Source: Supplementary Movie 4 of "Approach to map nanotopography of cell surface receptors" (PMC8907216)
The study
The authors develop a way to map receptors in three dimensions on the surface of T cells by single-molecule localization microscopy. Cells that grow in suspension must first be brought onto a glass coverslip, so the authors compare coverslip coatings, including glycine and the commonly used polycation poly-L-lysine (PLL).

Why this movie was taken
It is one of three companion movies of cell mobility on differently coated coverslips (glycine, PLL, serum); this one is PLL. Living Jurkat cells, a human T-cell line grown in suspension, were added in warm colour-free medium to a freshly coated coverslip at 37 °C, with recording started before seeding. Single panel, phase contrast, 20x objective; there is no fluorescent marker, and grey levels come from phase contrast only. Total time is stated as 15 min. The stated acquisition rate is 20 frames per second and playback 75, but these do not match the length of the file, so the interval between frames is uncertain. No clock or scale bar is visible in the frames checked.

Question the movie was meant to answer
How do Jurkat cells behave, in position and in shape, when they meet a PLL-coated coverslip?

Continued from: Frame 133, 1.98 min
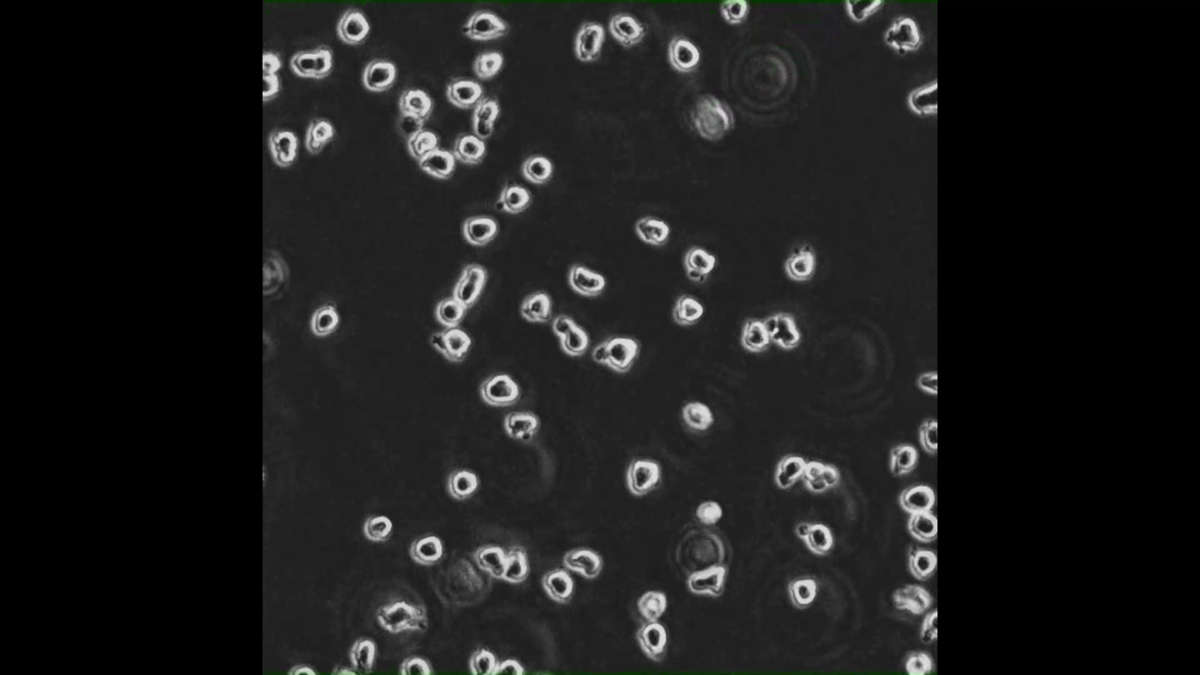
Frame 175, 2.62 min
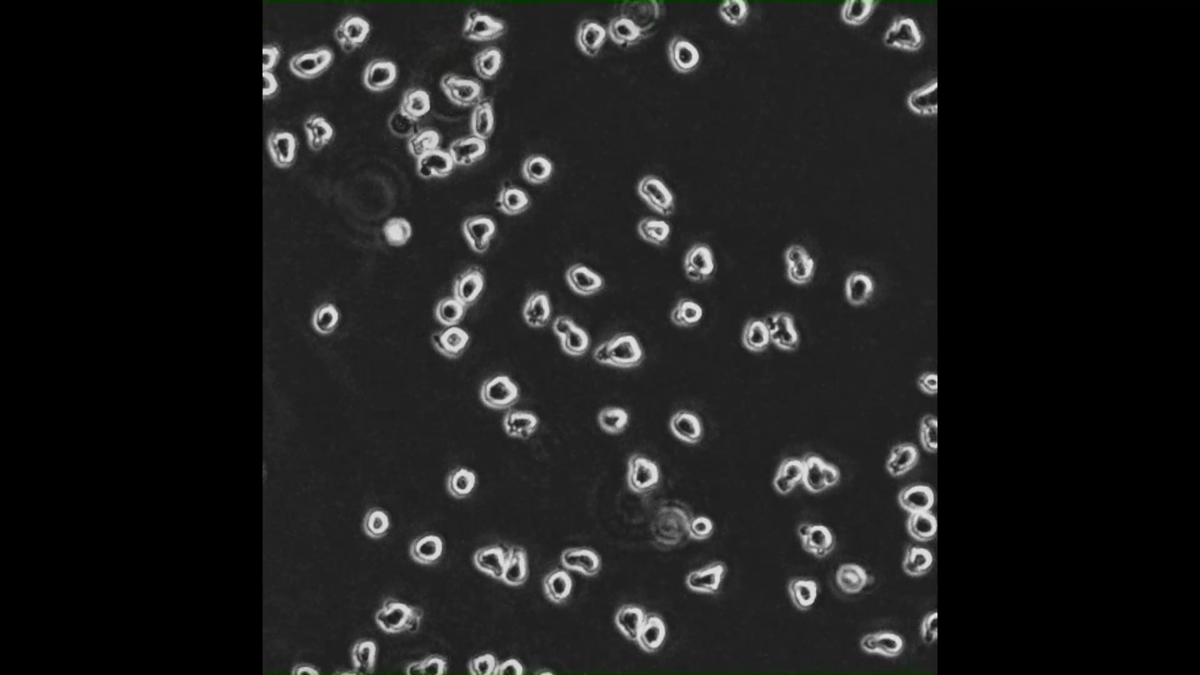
Captured Jurkat cells go on remodelling their surface while staying where they were caught, so PLL stops travel but not cortical activity. In the knobbed cell right of centre, the small dark knobs swell into one broad lobe, which then brightens, leaving the cell two-lobed. That fits blebs enlarging and filling with cytoplasm, though phase contrast cannot prove it. The dark lobe at upper left behaves differently: it swells to nearly the width of a cell while its parent becomes smaller and rounder, then stops without being drawn back. Blebs in other cells usually retract within one to two minutes (PMC4632591), so this may be a damaged, fluid-filled blister. The lobes on the smaller cell of the lower-right pair merge into a fuller body with one side lobe. Left of centre, a rounded cell draws out into a teardrop while an elongated one shortens. Local cortical contraction and new PLL contacts may both contribute. No thin, flattened margin appears, so this is not yet clear spreading.

Capture continues. One cell drifts over two attached cells and skirts a third before braking and sharpening on open glass. A long cell arrives already elongated and stops above its neighbour, keeping that shape.

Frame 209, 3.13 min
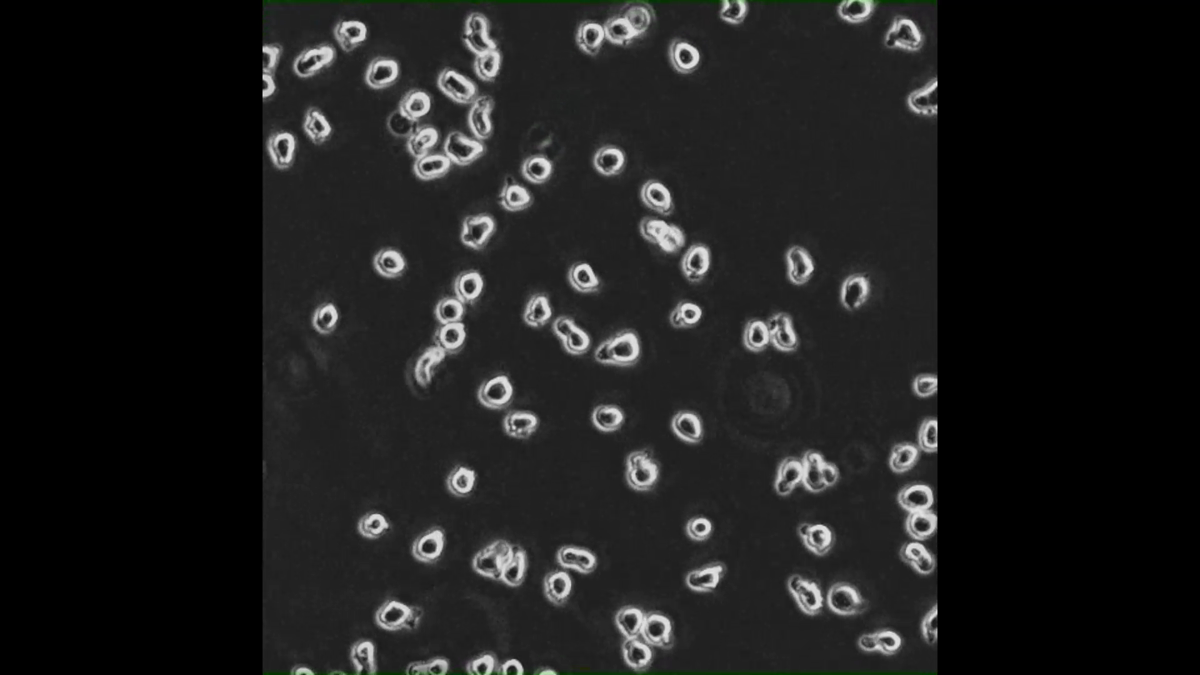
Captured Jurkat cells keep reshaping in place, with lobes forming on some cells as others smooth out. The round-bodied cell at the lower right draws out into a long, rough-lobed form, the cell at the upper left lengthens until it meets its neighbour, and one at the right edge becomes two-lobed. Meanwhile the right cell of the central-right pair loses its dark knobs, and the elongated cells near the centre and atop the left-hand column round up. Two-way change of this kind suits a contractile cortex that blebs and then retracts membrane, although rolling onto new PLL contacts could contribute. The cells still show no flattened margin, so I see no clear spreading.

PLL still captures newcomers. One from the top edge moves in long steps, then brakes abruptly as it sharpens on open glass. Another crosses the lower pair and stops touching it, while faster, blurred cells continue past. A bent cell beside the left-hand column and one overlapping the central pair are not yet clearly held.

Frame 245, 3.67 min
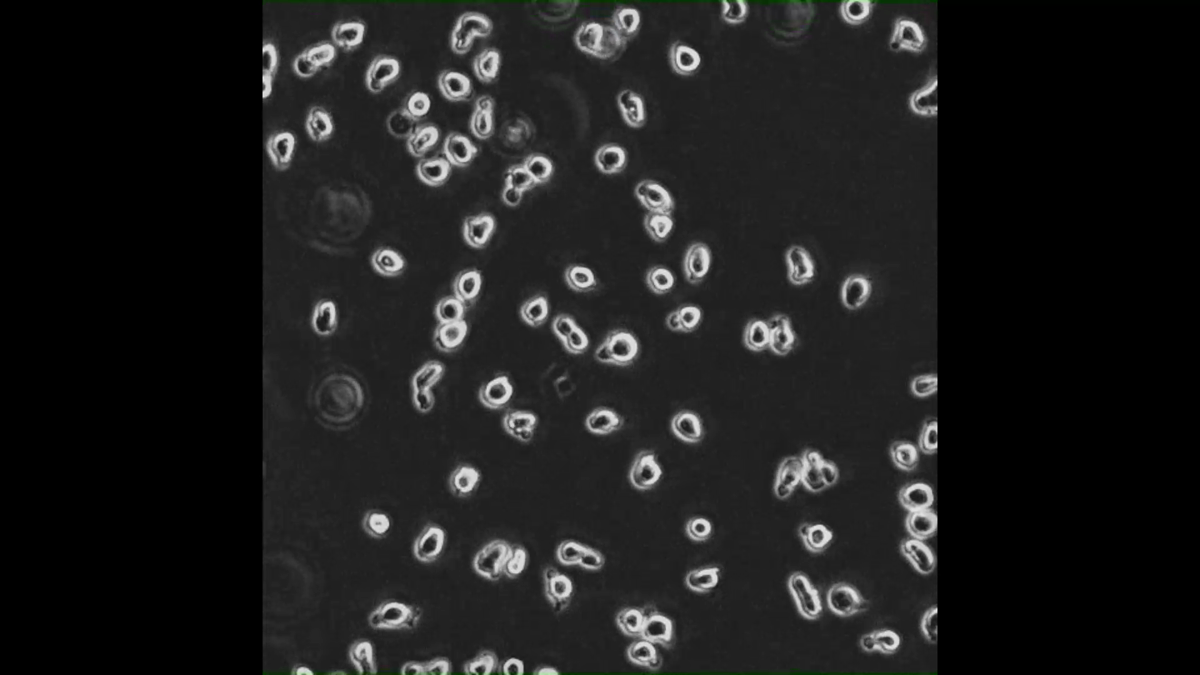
PLL now catches Jurkat cells whose shapes diverge after landing. The cell leaving the top trio drifts in as a bright round body, brakes, then becomes elongated and uneven as it comes into focus on open glass, and stays that way. The cell that overlapped the central pair also arrives round, but stops alone and remains round. PLL contact may therefore provoke cortical change in some cells, although defocus could have hidden irregularities before landing. The bent cell below the left-hand column slides free and holds, with a pinched waist.

Anchorage also leaves room for local movement: left of the upper centre, an attached cell shifts its body against its neighbour, loses its upper knob and leaves a round dark lobe behind. Cortical contraction moving cytoplasm could do this, as could pivoting on a few PLL contacts.

Reshaping still runs both ways. The rough-lobed cell at lower right smooths into a rod, while one below centre becomes dumbbell-shaped. The apparent bulk in the top trio comes from a suspended cell overlapping it, not spreading.

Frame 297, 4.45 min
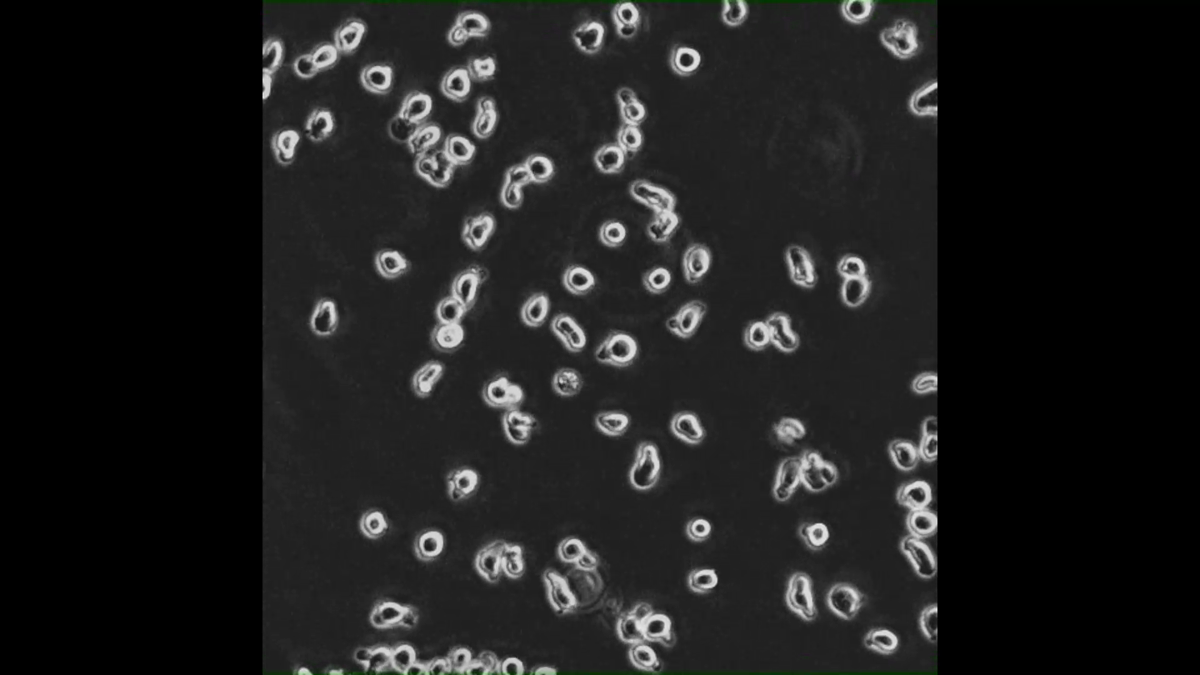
Jurkat cells are still braking onto PLL, and several now stop while touching neighbours. One slides across the attached elongated cell at upper centre and stays wedged beneath it, against the next cell downstream. Another, at right, shortens its steps and rests on the upstream side of an attached cell. Two more, one round and one lumpy, sink into the crowd along the bottom edge, the round one after passing over a held cell. All stay put in sharp focus, so glass contact is likely, although neighbours may block the way and help arrest. A further cell crosses an attached one, then halts alone and round. A speckled cell left of centre is nearly stopped, and a lumpy one at right still drifts.

Held cells keep reshaping both ways. One below centre stretches gradually into a pear shape, and a lobed cell right of centre becomes longer and tapered, while an elongated cell at lower left rounds up. Left of centre, an attached cell swells out a bright side lobe over about twenty seconds. The bent cell below the left-hand column loses its pinched lower end. These sustained changes fit cortical contraction and relaxation, with new PLL contacts possibly contributing. The large blurred disc near the bottom is a suspended cell passing overhead, so spreading is still not evident.

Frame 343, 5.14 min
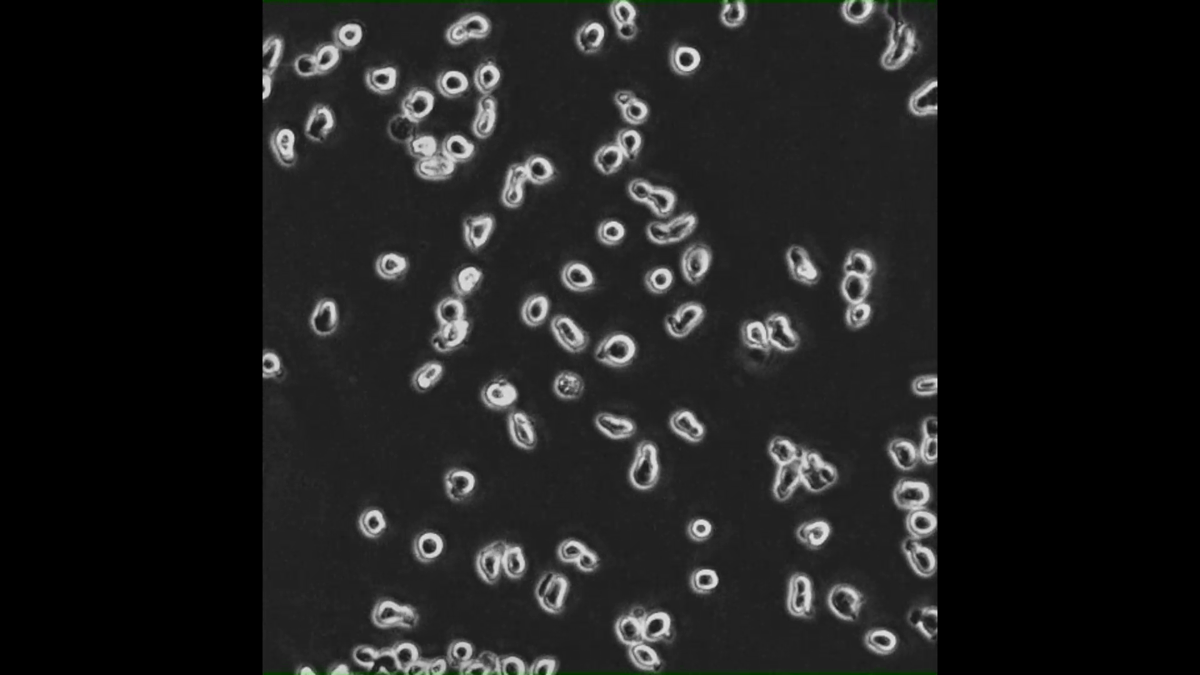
PLL captures the last arrivals of this interval by the same gradual braking, while held Jurkat cells keep changing shape in place. One cell enters high above focus near the top, shortens each step as it sinks, crosses the attached pair at right and stops sharp just below it. The lumpy drifter lodges against the lower-right pair and stays. The speckled cell left of centre also holds, but remains grainy with a weak halo; it may be damaged, which is a guess. A dim, dark body drifts past the central-right pair without dislodging it.

The two attached cells that touch above and right of centre come apart as they reshape: the lower one stretches into a curved rod, and the upper one narrows at the waist into two lobes. The cell wedged at upper centre changes much less, drawing only to a small point. Conversely, the two-lobed cell left of centre rounds up and the lobed one beneath it smooths into an oval. These gradual changes fit shifting cortical tension. The upper-right cell elongates near a thin strand, perhaps a membrane tether or passing debris. No clear flattened margin appears.

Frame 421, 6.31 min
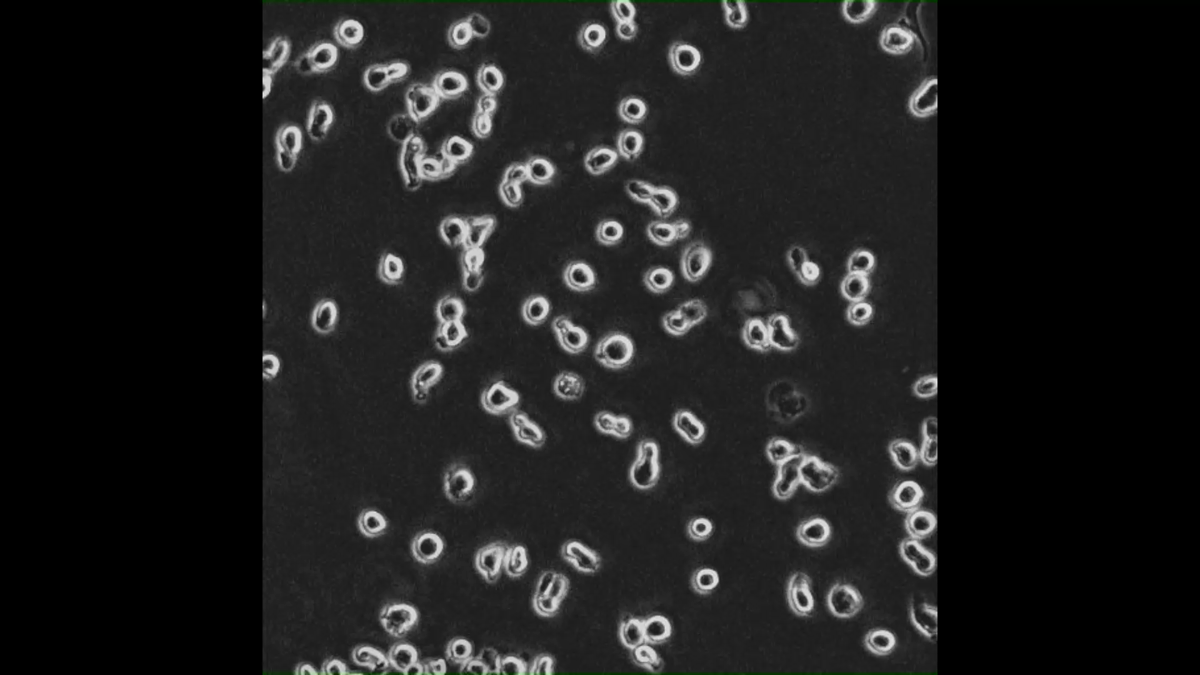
Several captured Jurkat cells contract toward one end and leave a pale, dark-centred lobe behind, within the outline they had before. Below the triangular cell at upper left of centre, an irregular cell does this quickly: its body shrinks to a bright ball and moves up to touch the triangular cell, while the lobe holds the body's former place. At upper left one half of an elongated cell turns pale, and right of centre a long cell gathers into a bright ball at one end. Cortical contraction emptying part of the cell would fit, with PLL probably gripping the membrane left behind; a new bleb pushed outward fits less well, because the lobes do not extend beyond the old outlines. Elsewhere a cell at upper centre loses its side lobe, and the curved rod above and right of centre shortens, so reshaping still runs both ways, without clear spreading.

The upper-right cell rounds up away from its strand, which remains, making a membrane tether less likely. A newcomer drifts over the upper-left group, sharpens and lodges against the triangular cell. The dim body slows and stops downstream of the central-right pair. Its weak halo suggests a damaged cell, which PLL charge could hold without active adhesion.

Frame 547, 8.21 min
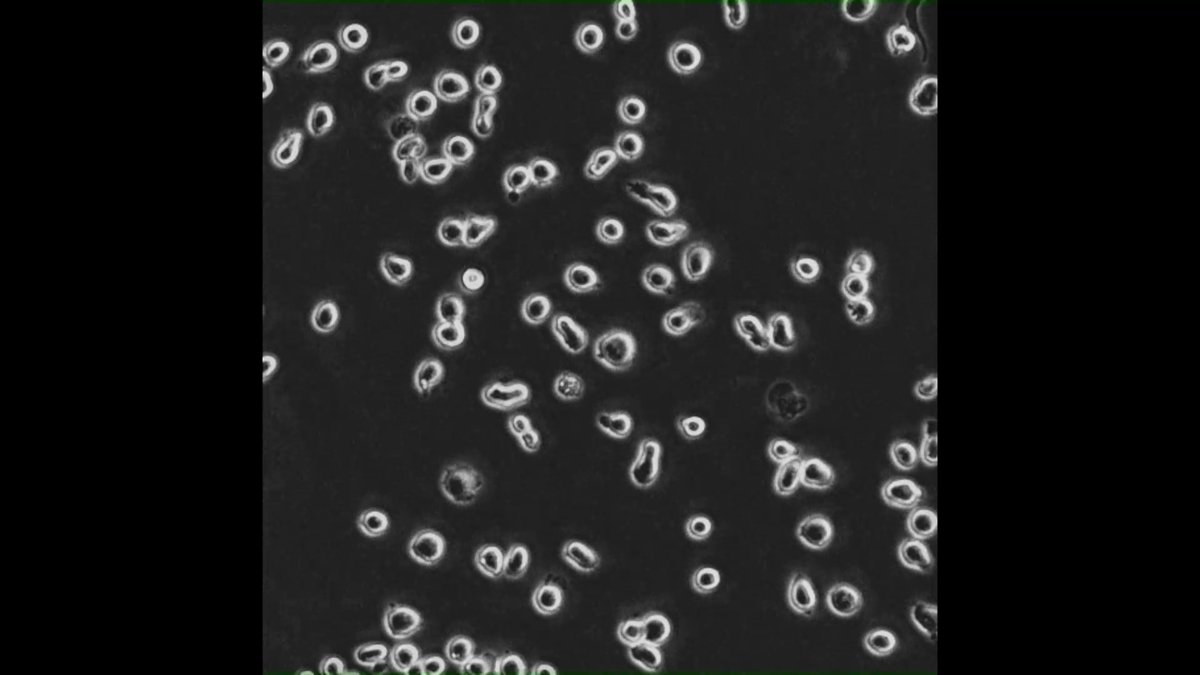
Jurkat cells now mostly take their dark lobes back, and I see no new captures. The lobes at upper left and right of centre shrink away, leaving round cells, as expected when cortex reassembles under detached membrane and draws it in, which in other cells takes one to two minutes (PMC4632591). Beside the triangular cell at upper left of centre, the compact body lets go of that cell and, in under a minute, moves back by about its own width to where its lobe had stayed, while the lobe disappears. The lobe was therefore the part still held, probably by PLL, and the contact with the neighbour was the one that gave way. The body then looks bright and out of focus, perhaps standing tall on a small contact. A second, angular cell farther down, left of centre, stretches into a rod, while a rod right of centre rounds up.

A different change is under way at lower left: one cell steadily broadens, turns grainy and loses its halo. Leakage and swelling of a damaged cell would fit, since diluted cytoplasm retards light less, but flattening onto PLL would also thin it. The large round cell near the centre dims and widens more mildly, so general spreading remains unproven.

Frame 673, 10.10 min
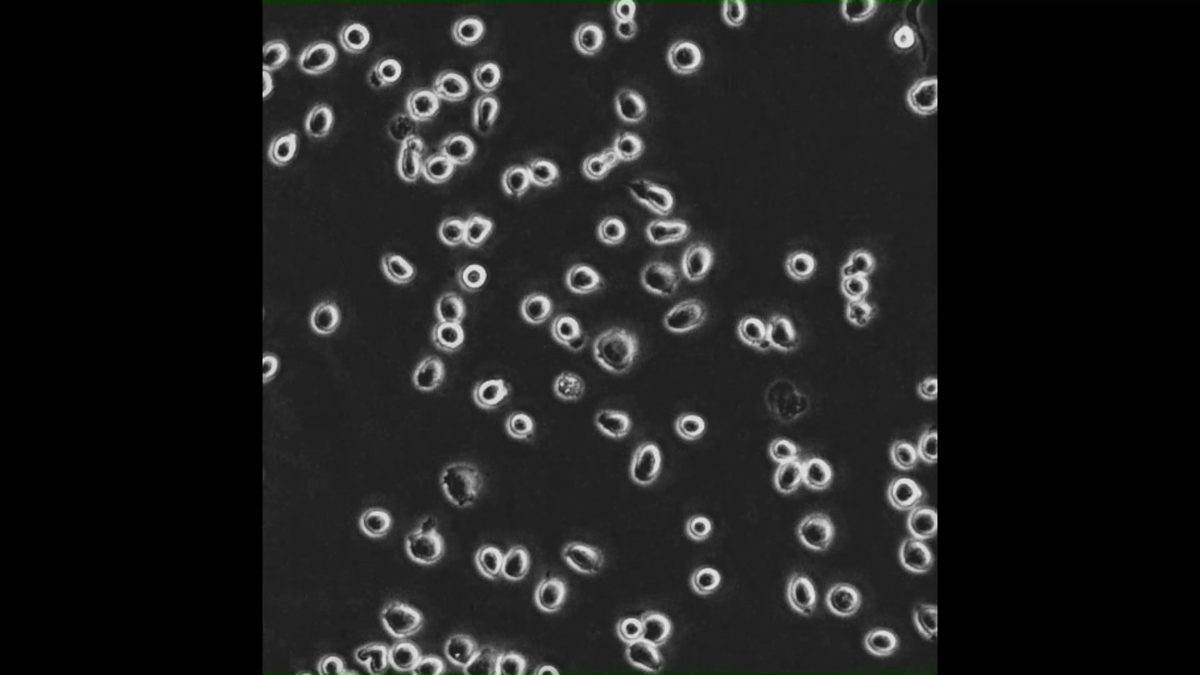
Jurkat cells keep shifting cytoplasm between body and lobes at fixed positions on PLL, and I see no new capture. Left of centre, a long dumbbell cell draws into one bright body within about half a minute, leaving a pale lobe that shrinks to a knob. The two-lobed cell below it, and the rod nearer the centre, follow more slowly, each ending round with a small dark lobe. Cortical contraction emptying one end would fit. A cell at lower left also pushes out a dark bleb.

Some cells are instead becoming thinner or more dilute. Right of centre, one broadens gradually, with grainy texture and a fading halo, while its lobed neighbour below fills out into a dim oval. Early flattening onto PLL now looks more plausible, but swelling or damage could look alike. The broad cell at lower left stops widening and keeps a ragged edge, so it has not progressed to a ghost.

The bright body that had let go sharpens again, showing that standing taller can reverse, while the upper-right cell turns bright and round.

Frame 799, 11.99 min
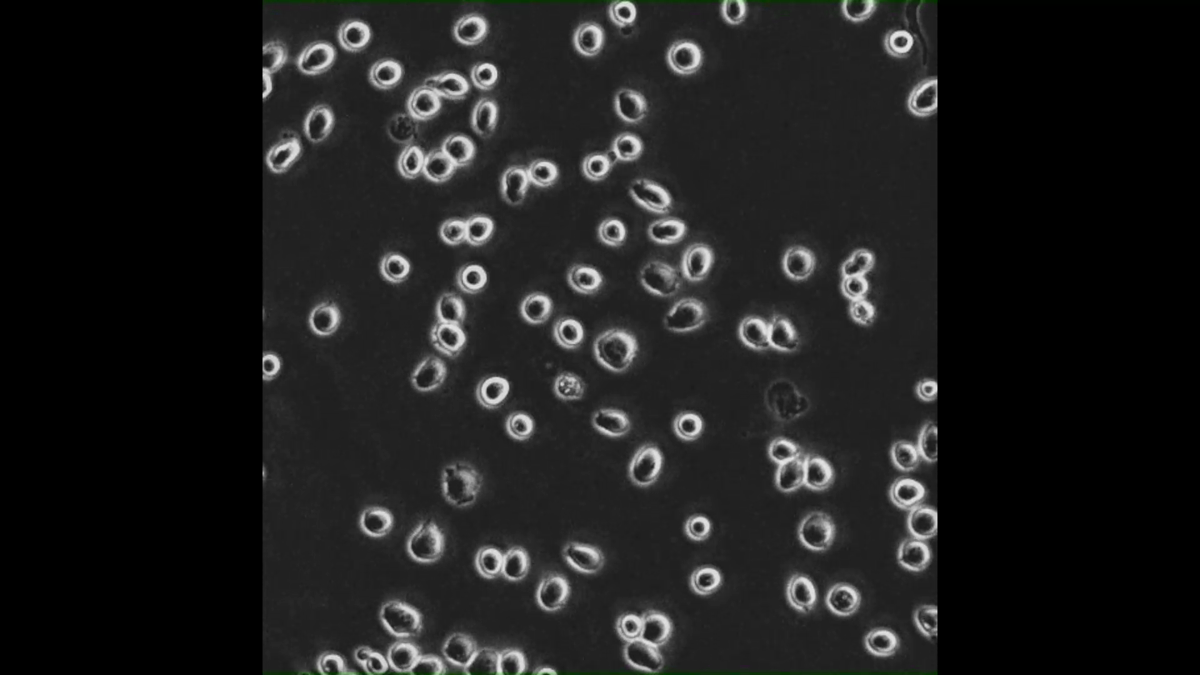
Retraction now outpaces new lobe formation in the Jurkat cells, while PLL holds their bodies in place and I see no new capture. The lobed cells at upper left and just left of centre lose their dark lobes within about a minute and end round, as if a rebuilt cortex had drawn the blebbed membrane in. The long cell under the dark, grainy body at upper left shortens to a lozenge. In the topmost pair, the lower body empties to a dark knob, so it was probably a lobe of its neighbour rather than a second cell.

Blebbing has not stopped. One cell left of the upper centre pushes out a dark bleb, which then fills and lengthens the cell, the reverse of retraction; another near the left edge elongates and gains a dark cap.

Thinning stays selective: a round cell at right slowly widens and dims, while the already broad cells hardly enlarge. Population-wide spreading on PLL is therefore still not evident.

